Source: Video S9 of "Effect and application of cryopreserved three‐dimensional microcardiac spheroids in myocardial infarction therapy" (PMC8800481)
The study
The authors make cardiomyocytes from human pluripotent stem cells, use the surface protein CD71 (transferrin receptor 1) as a marker to select them, and test single cells and small aggregates in hypoxia, after freezing, and after transplantation into a rat model of myocardial infarction.

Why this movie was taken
The text cites Videos S8 and S9 together, with a supplementary figure, for CD71-positive cardiomyocytes derived from human induced pluripotent stem cells (hiPSC) and cultured for more than 70 days. The file has no descriptive caption, so the cell type and culture age are inferred from that citation and not confirmed by any label; the exact day and how S9 differs from S8 are not given. The frames show one elongated object, in a single panel of transmitted light that looks like phase contrast. No fluorescent marker is visible. The text names none of the structures inside it. No clock or scale bar is visible, and frame interval, playback speed and magnification are not stated.

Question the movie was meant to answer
What are the shape, internal appearance and behaviour over time of such a cell after long culture, and does it move or change shape?

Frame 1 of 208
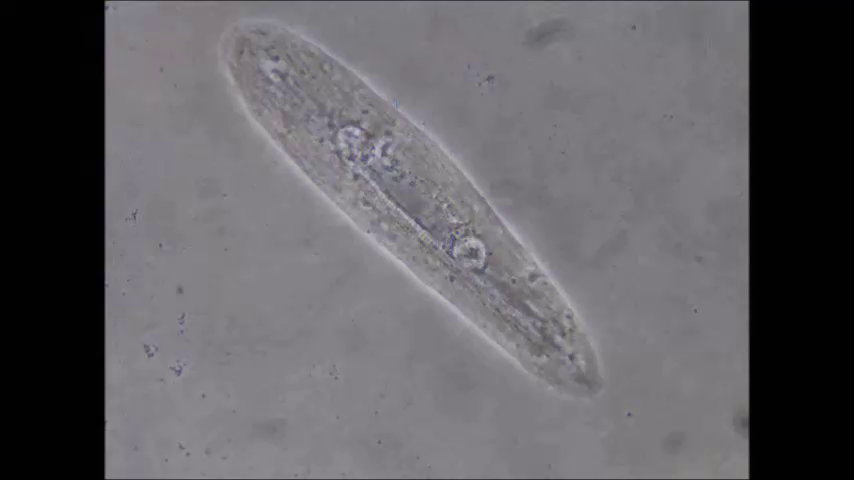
The cell is probably a single cardiomyocyte derived from human induced pluripotent stem cells and kept for many weeks, though no marker here confirms that. Such cells usually start out rounded or irregular. With long culture they can lengthen as myofibrils align along one axis, becoming more like the rod-shaped cells of adult heart. In a working cardiomyocyte, an action potential admits calcium through L-type channels, which triggers more release from the sarcoplasmic reticulum. Calcium then binds troponin, myosin pulls on actin, and the sarcomeres shorten until calcium is pumped away. The movie can test whether this cell does that, by shortening along its length and relaxing, or whether it crawls or stays still.

At this moment the cell is a long spindle with tapered ends, with no neighbour in view to drive it, so any beat would probably arise within the cell unless it is paced from outside. Its smooth, unblebbed outline suggests an intact membrane. Two rounded bodies lie along the midline, ringed by granules; they may be two nuclei, the one with a dark centre perhaps showing a nucleolus, but vacuoles are possible. Lengthwise streaks and a straight ridge between them fit aligned myofibril bundles, although no sarcomere striations are clearly resolved. One frame cannot show whether the cell is contracted or relaxed.

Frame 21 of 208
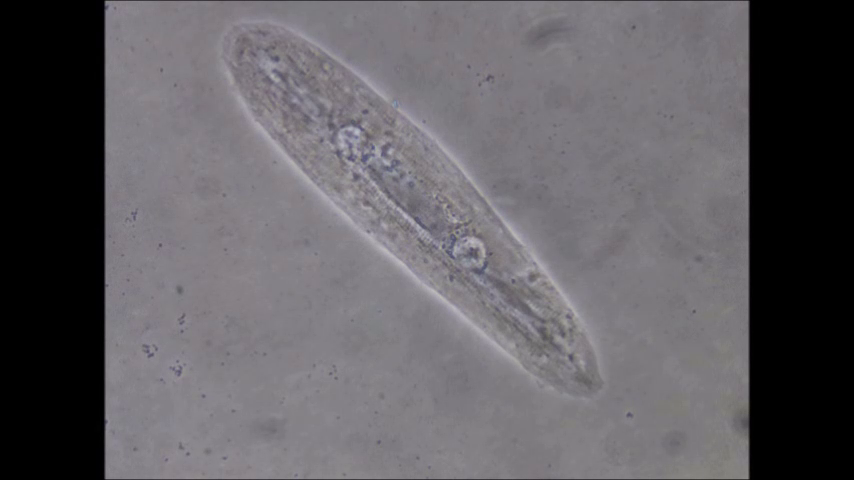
The cell rests through most of this interval and then takes what looks like the first step of a contraction. Up to frame 20 its outline, its two rounded bodies and the granules around them hold their places, so it neither crawls nor beats. In the new picture that arrives at frame 21, the cytoplasm near both tips gains faint lengthwise streaks and the dark-centred body shifts toward the cell's middle, by less than 0.1% of the cell's length. The outline and the debris outside stay put. So small a step needs the next pictures to confirm it.

The ridge between the rounded bodies now shows fine, regular cross-bands. Such banding fits sarcomeres lined up in register within a myofibril bundle, which supports a cardiomyocyte identity and an organised contractile apparatus. The clearer view reflects image sharpness rather than new assembly, because the empty background sharpens at the same time. If a twitch is starting, calcium is probably beginning to free binding sites for myosin, although nothing here reports calcium.

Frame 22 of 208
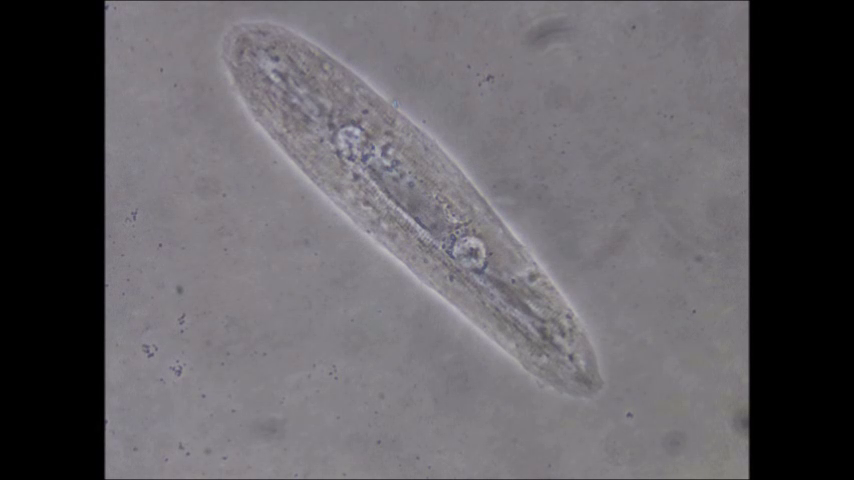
The cell shows nothing new in this step, because this frame repeats the picture that arrived at frame 21; the recording mostly refreshes only every two to four frames. The faint streaks near the tips and the slight inward shift of the dark-centred body therefore cannot be said to have stalled, grown or reversed, and a contraction that has just begun remains possible.

The fine cross-bands along the ridge between the rounded bodies are still present, which fits sarcomeres aligned in register, but a repeated picture adds no independent evidence and cannot show whether this bundle is shortening.

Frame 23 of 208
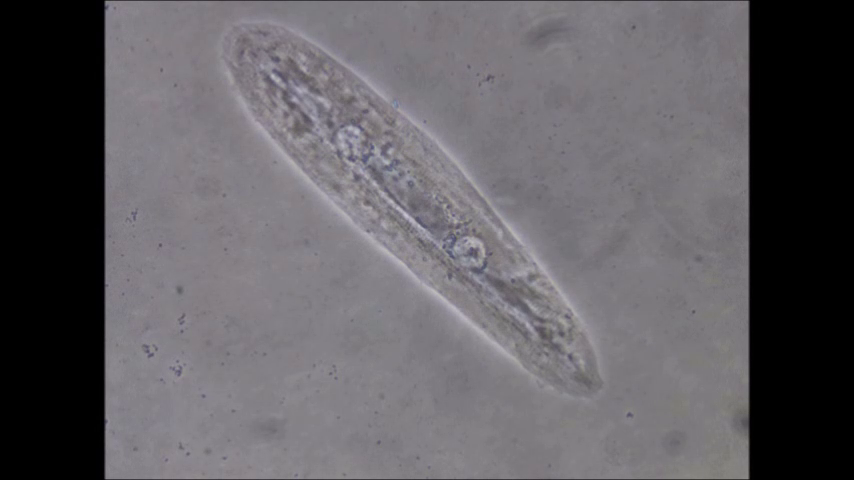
The cell contracts strongly inside a nearly fixed outline, carrying on the change that began at frame 21. The cytoplasm between the granular body and the nearer tip turns from hazy to coarsely streaked, the streaks near the opposite tip sharpen, and the cross-bands fade along much of the central ridge. The dark-centred body moves inward, so the two rounded bodies draw about 1% closer together, and the cytoplasm just inside the granular-body tip also moves inward. Debris outside stays equally clear and still, so focus or stage drift is unlikely.

Calcium has probably let myosin engage actin, and the myofibrils are bunching and thickening locally, altering how light passes through them and blurring the banded bundle. The outer edge of each tip yields by no more than about 0.1% of the cell's length, so shortening is internal and the cell as a whole is close to isometric, as expected if its ends are firmly attached. A return to the hazy, banded state would support a beat.

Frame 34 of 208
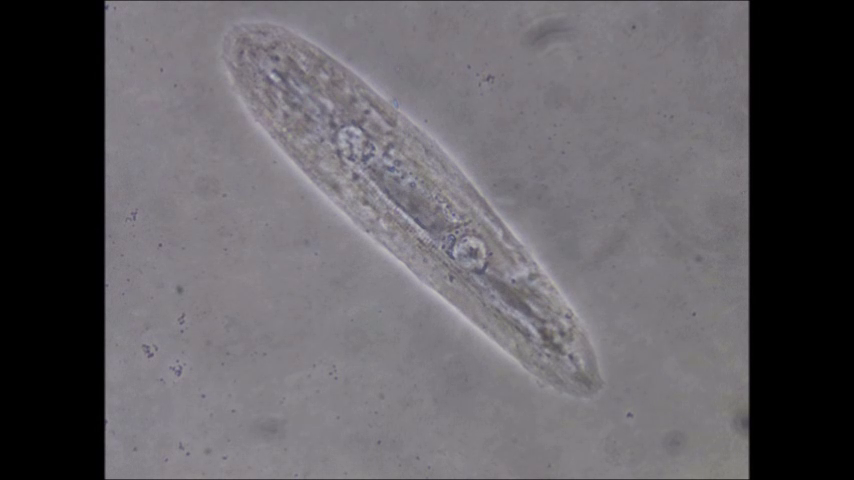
The cell's contraction peaks and then starts to relax, the middle ahead of the ends. The streaks near both tips reach full strength at about frames 26 to 30. From frame 29, while they are still coarse, cross-bands start to return on the ridge beside the dark-centred body. That body moves back out and by frames 31 to 33 passes slightly beyond its resting place, leaving the two rounded bodies about 1% farther apart than at rest. At frame 34 their spacing is near normal again and the streaks beyond the granular body have lost over half their strength. The outline barely moves.

Probably the central myofibrils lose tension first and the still-active ends stretch them before the whole cell relaxes. In other work, sarcomeres of hiPSC-cardiomyocytes on stiff substrates compete in a tug-of-war, some being overextended while the cell shortens little (PMC13574337). A build-up over roughly 5 to 8 frames and a slower decline now under way fit a cardiac twitch, in which relaxation waits for SERCA and the sodium–calcium exchanger to clear calcium. A repeat of this cycle would be stronger evidence of beating.

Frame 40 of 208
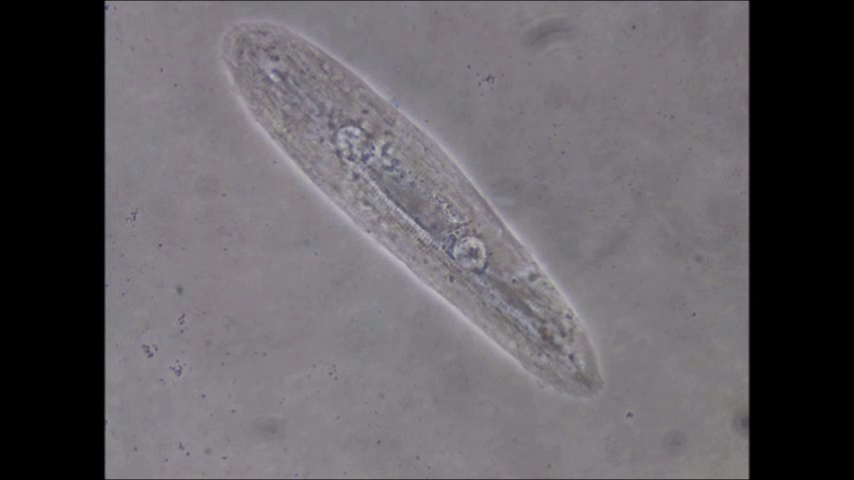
The cell continues to relax, in steps that arrive with the new pictures at frames 37 and 40. By frame 40 the streaks beyond the granular body have fallen to about an eighth of their peak strength and given way to finer lengthwise texture. The crease along the flank beside the dark-centred body fades more slowly, to about half at frame 37 and a quarter at frame 40. Cross-bands become clearer near the two ends of the central ridge, as expected if neighbouring sarcomeres settle back into register. The two rounded bodies are back in their resting places.

Probably calcium has fallen and cross-bridges have detached, while elastic elements such as titin restore the myofibrils' resting length and let a buckled cortex flatten. A remainder of the change is still present, so recovery is not quite complete. The cell does not crawl, and a second cycle is still needed to establish beating.

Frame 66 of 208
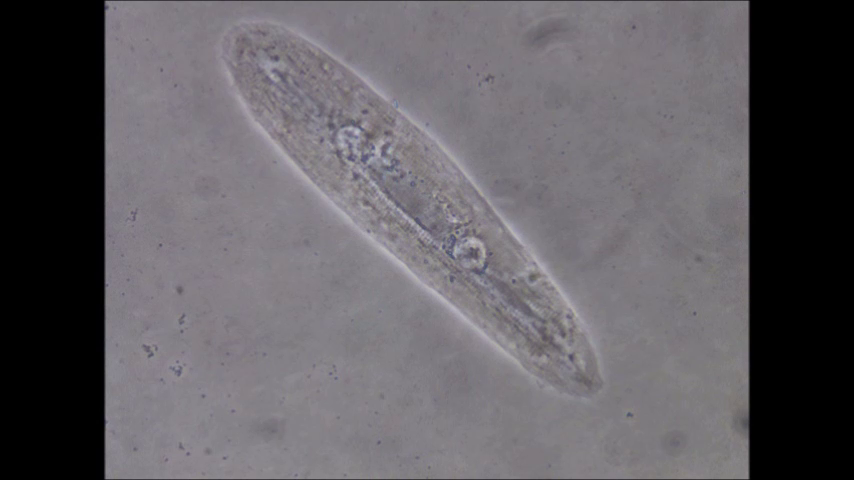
The cell finishes settling and then stays quiet, as expected of a cardiomyocyte between beats, if the earlier change was a beat. What remains of the streaks and the flank crease fades mostly by about frame 45 and the last trace goes by about frame 61, though image compression may hold on to old detail and lengthen that tail. The tips, the flanks and the two rounded bodies with their granules then hold their positions. The main episode thus ran from frame 21 to about 42, and the rest after it has already lasted about as long. In diastole, calcium would be low and tropomyosin would block most myosin-binding sites, while the sarcoplasmic reticulum refills. In other hiPSC-cardiomyocytes, weak inward-rectifier current contributes to a depolarised, spontaneously active membrane (PMC10751953), so a later beat is possible here.

The cross-bands on the central ridge look clearer by the end of the interval, with no measurable change in spacing, so the sarcomeres probably hold a steady resting length. A steady rest fits completed relaxation but does not prove beating, which still needs a second cycle.

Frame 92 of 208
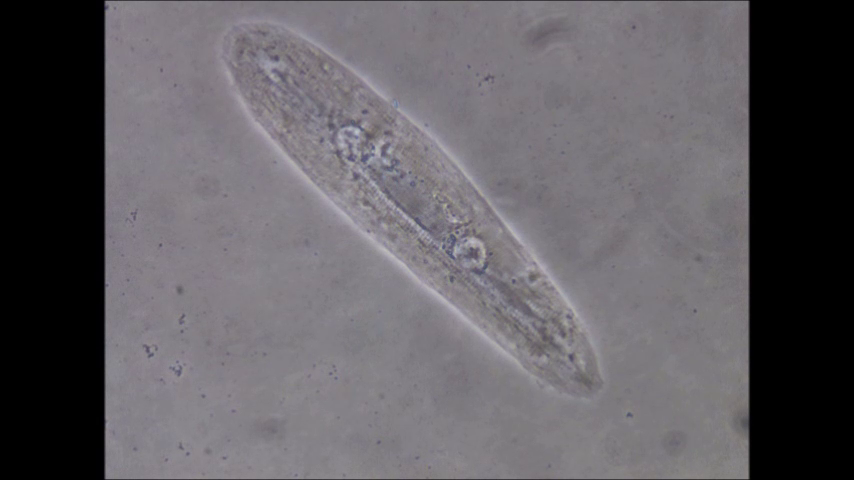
The cell remains at rest, with no second contraction: both tips, the flanks and the two rounded bodies keep their places, and the cross-bands on the central ridge persist at the same apparent spacing. An episode like the earlier one would have been evident. The quiet period since about frame 45 now lasts more than twice that roughly 22-frame episode, so if the cell beats, it does so slowly or irregularly.

A long pause could mean the membrane holds a fairly stable resting potential with little pacemaker drive; in other work, giving hiPSC-cardiomyocytes more inward-rectifier current slows or stops their spontaneous activity (PMC8235371, PMC10751953). A lone cell also has no neighbours to excite it through gap junctions. Equally, the earlier change may have been a single twitch, and continued stillness leaves repeated beating unproven. The steady bands suggest that the sarcomeres stay organised while idle.

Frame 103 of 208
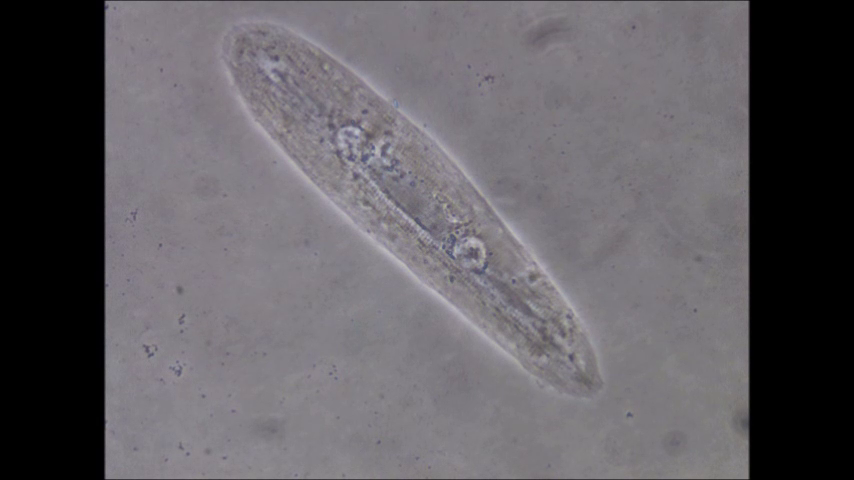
The cell stays at rest, with no twitch, crawling or change of shape: the tips, the flanks and the banded central ridge hold still, and the streaked state does not return. The quiet period since about frame 45 is now more than two and a half times as long as the single earlier episode, so beats following one another without a long pause are ruled out over this stretch, although a slow or irregular rhythm is not.

The granules around the two rounded bodies also keep their arrangement, with no visible transport or jostling. They are probably lipid droplets, lysosomes or mitochondria held in place by dense myofibrils and the surrounding cytoskeleton, although compression could hide very small movements. The steady outline and absence of blebs give no sign of membrane failure or hypercontracture, but stillness alone cannot show whether the cell remains excitable.

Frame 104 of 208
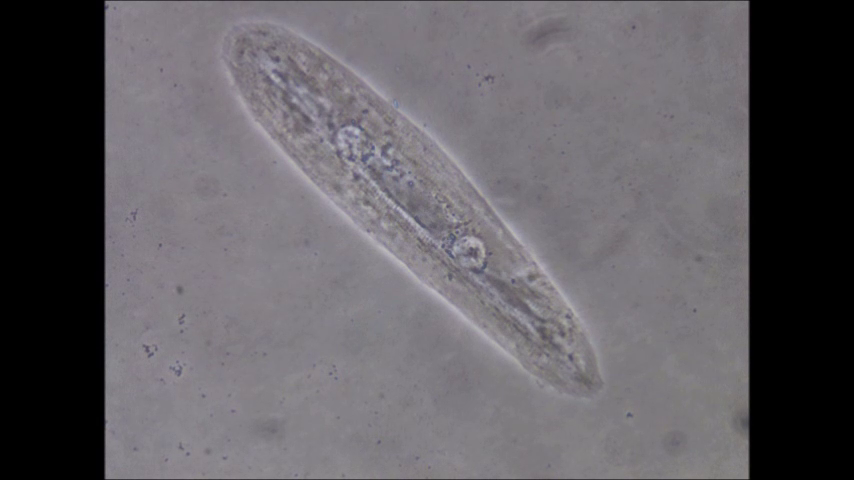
The cell appears to begin a second contraction after a rest of about 60 frames, which makes slow spontaneous beating much more likely than it seemed during the long pause. In this new picture, the cytoplasm beyond the granular body becomes streaked again, as it did at frames 21 to 23, and the texture near the dark-centred body sharpens. The change already reaches about half its earlier strength. The onsets are about 83 frames apart, although two onsets cannot establish a regular rhythm.

The outer edges of the tips stay in place, while the dark-centred body moves inward, so the two rounded bodies draw nearly 1% closer together, as they did at frame 23. Debris outside does not move, so the contraction is probably internal shortening against held ends, driven by calcium release and cross-bridge cycling. The cross-bands soften beside the dark-centred body but remain visible elsewhere, so this bundle has not lost its sarcomere order. Slower fading of the streaks would support relaxation.

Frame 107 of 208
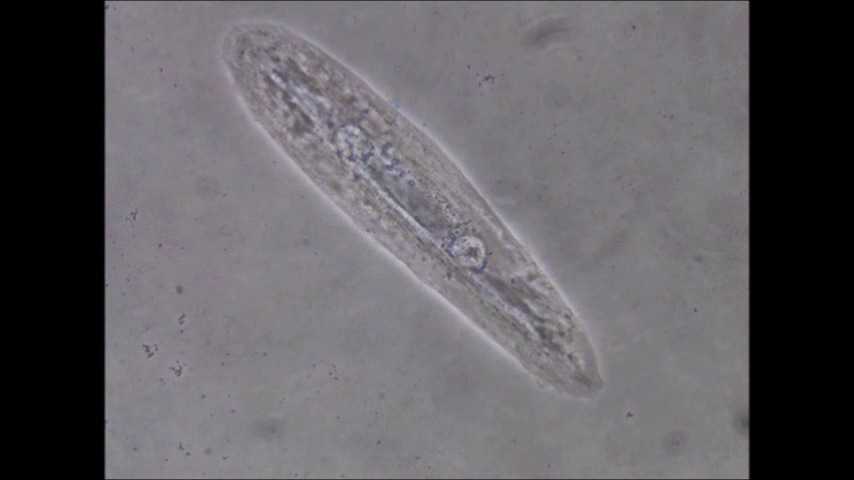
The cell drives its second contraction close to full strength, continuing the build-up that began at frame 104; frames 105 and 106 only repeat that picture, so they show no pause. The streaks beyond the granular body darken and coarsen, those near the opposite tip sharpen, and the cross-bands on the central ridge blur further, most of all beside the dark-centred body. A crease also stands out along the flank beside that body, where one faded during the earlier relaxation. The dark-centred body moves farther in, leaving the two rounded bodies about 1% closer together than at rest.

This recurrence of the frame 23 state, in the same regions and 84 frames later, strengthens the case for spontaneous beating. Probably more myosin is now engaging actin as calcium rises, so myofibrils bunch, the middle of the cell shortens and the slack cortex buckles. The outer edges of the tips hold, so shortening remains internal.

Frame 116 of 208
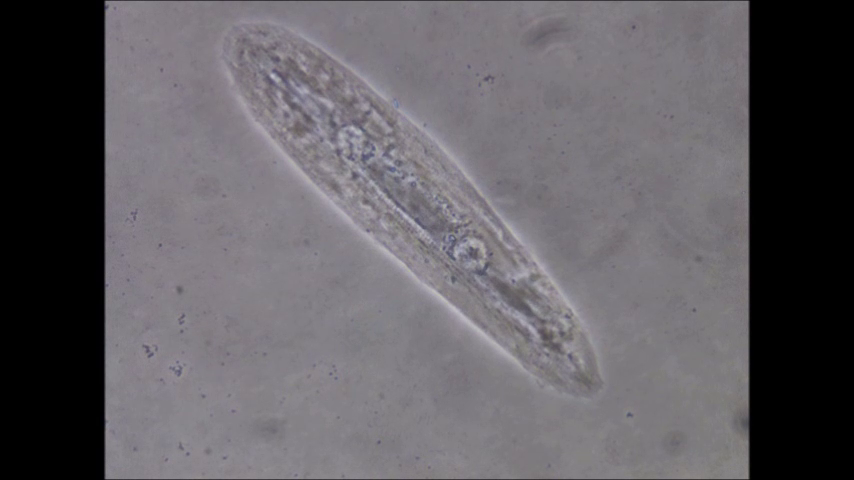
The cell passes the peak of its second contraction and is partway through relaxing, in the same order as after the first. The streaks near both tips are strongest at about frames 110 to 114. Meanwhile cross-bands begin to return from about frame 110 on the ridge beside the dark-centred body. The streaks beyond the granular body weaken only from frame 115, and the flank crease persists, so relaxation is incomplete.

The dark-centred body reverses from its inward position and by frame 115 lies slightly beyond its resting place, leaving the two rounded bodies nearly 1% farther apart than at rest, as happened at frames 31 to 33. Probably calcium removal and cross-bridge detachment reduce tension in the central bundle first, so its sarcomeres realign while the still-contracting ends stretch it. The outer edges of the tips hold, so this exchange of length stays inside the cell. The repeat of both the time order and the movement strengthens the case for a twitch-like cycle.

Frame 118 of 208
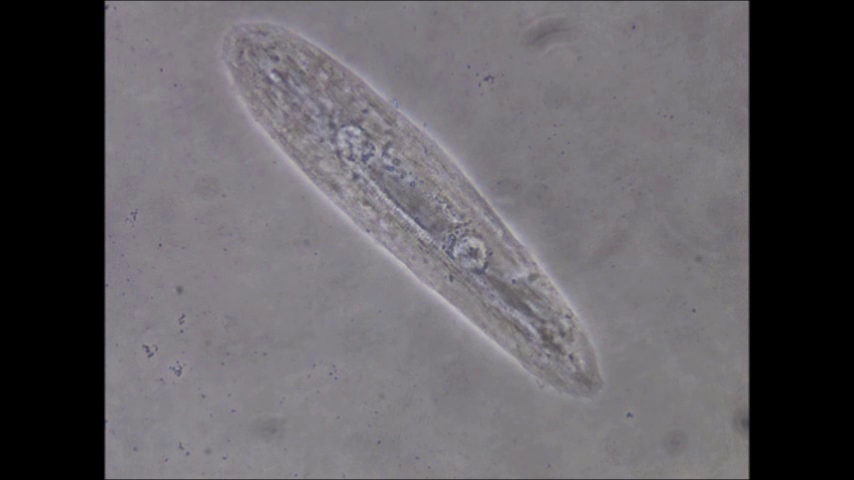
The cell takes a large step towards rest, and its second relaxation follows the first closely. The coarse mottling beyond the granular body falls to about a third of its peak, while the crease along the flank beside the dark-centred body is still plain at about three quarters. The two rounded bodies return to their resting places after the outward swing of the dark-centred body. The first relaxation reached this same stage at frame 34, 13 frames after its onset; here it comes 14 frames after the frame 104 onset, so the two episodes run on nearly the same schedule.

Probably calcium has fallen far enough for most cross-bridges to detach, ending the pull of the ends on the middle and letting titin and other elastic elements draw the myofibrils back. The cortex, still buckled along the flank, lags behind. The outer edges of the tips hold, keeping the recoil internal.

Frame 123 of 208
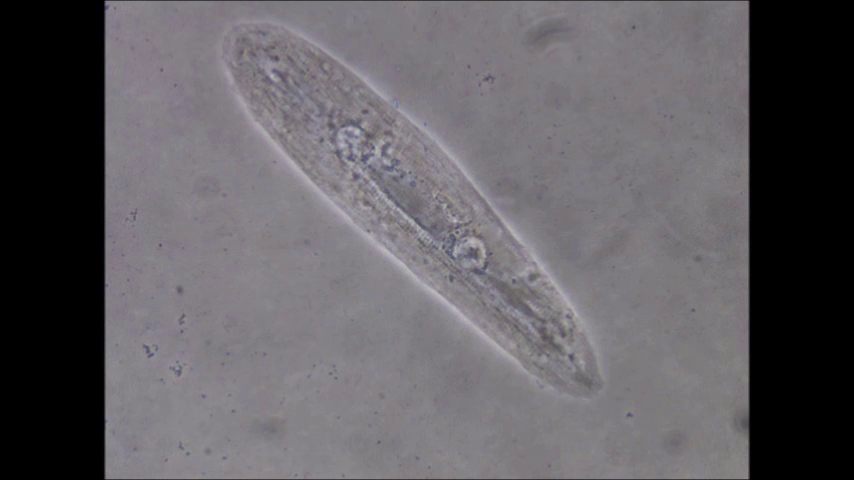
The cell nearly completes its second relaxation. The largest remaining change comes at frame 120: the flank crease beside the dark-centred body drops from most of its strength to about a third, the mottling beyond the granular body gives way to finer lengthwise streaks, and cross-bands sharpen at both ends of the central ridge. By frame 123 the streaks are down to about a tenth and the crease to about a quarter.

Measured from their onsets at frames 21 and 104, both relaxations bring the streaks beyond the granular body to about a fifth of their peak after 16 frames. That similarity supports a reproducible twitch rather than a random disturbance, although a refresh of the video encoding at frame 119 limits the exact timing. Probably the last attached cross-bridges are releasing as calcium returns to its diastolic level, letting titin restore resting sarcomere length and register. The two rounded bodies hold their resting places and both tips stay fixed, so the cell recovers without crawling or changing overall shape.

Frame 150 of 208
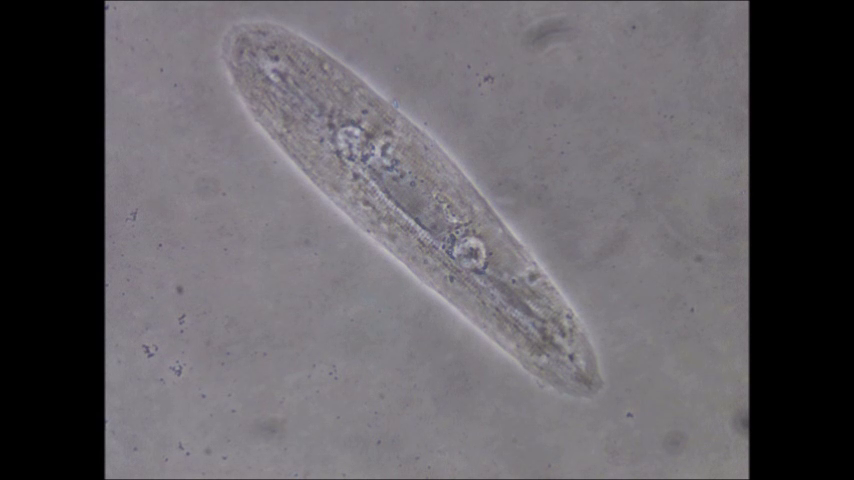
The cell loses the last traces of its second contraction and stays at rest, with no third one: the coarse streaks and flank crease fade out over the first part of the interval and do not return, and the tips, the two rounded bodies and their granules keep their places. The rest since about frame 125 has lasted some 25 frames, less than half the roughly 60-frame pause between the first two episodes, so this quiet is what a slow rhythm would predict. If the 83-frame interval between onsets repeats, the next contraction should begin near frame 187, which would be a real test of regularity.

The cross-bands on the central ridge remain, and look a little clearer along its length without a measurable change in spacing. A similar crispness appeared in the earlier rest, so sarcomeres may still be settling into register, although image sharpness could explain it. Calcium is probably low and the sarcoplasmic reticulum reloading while the membrane rests or drifts slowly towards threshold; nothing here reports either.

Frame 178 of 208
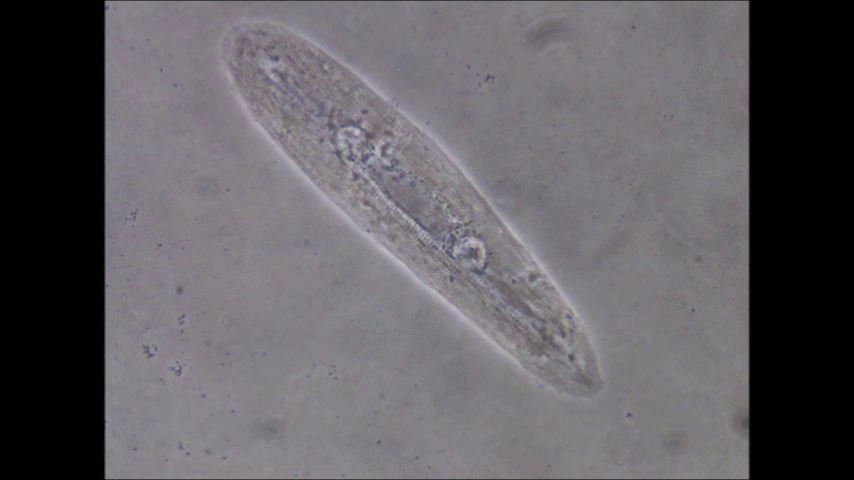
The cell remains in its resting phase, with no third contraction. The tips, flanks, two rounded bodies and granules hold their places, and neither the coarse streaks nor the flank crease returns. The rest since about frame 125 now spans some 53 frames, still shorter than the earlier pause of about 60, so the absence of an early beat is compatible with a slow, regular rhythm without demonstrating one. If the onset interval repeats, the next contraction should begin near frame 187.

The central ridge keeps its cross-bands at the same apparent spacing, and fainter banding of similar spacing continues beyond the dark-centred body, so sarcomere register may extend past this one bundle. The bands gain a little more contrast, but fine detail tends to accumulate in compressed video of a still scene, so this does not show that the sarcomeres are still settling. Probably the myofibrils are at a stable diastolic length, with calcium low and any pacemaker drift electrically silent to this kind of imaging.

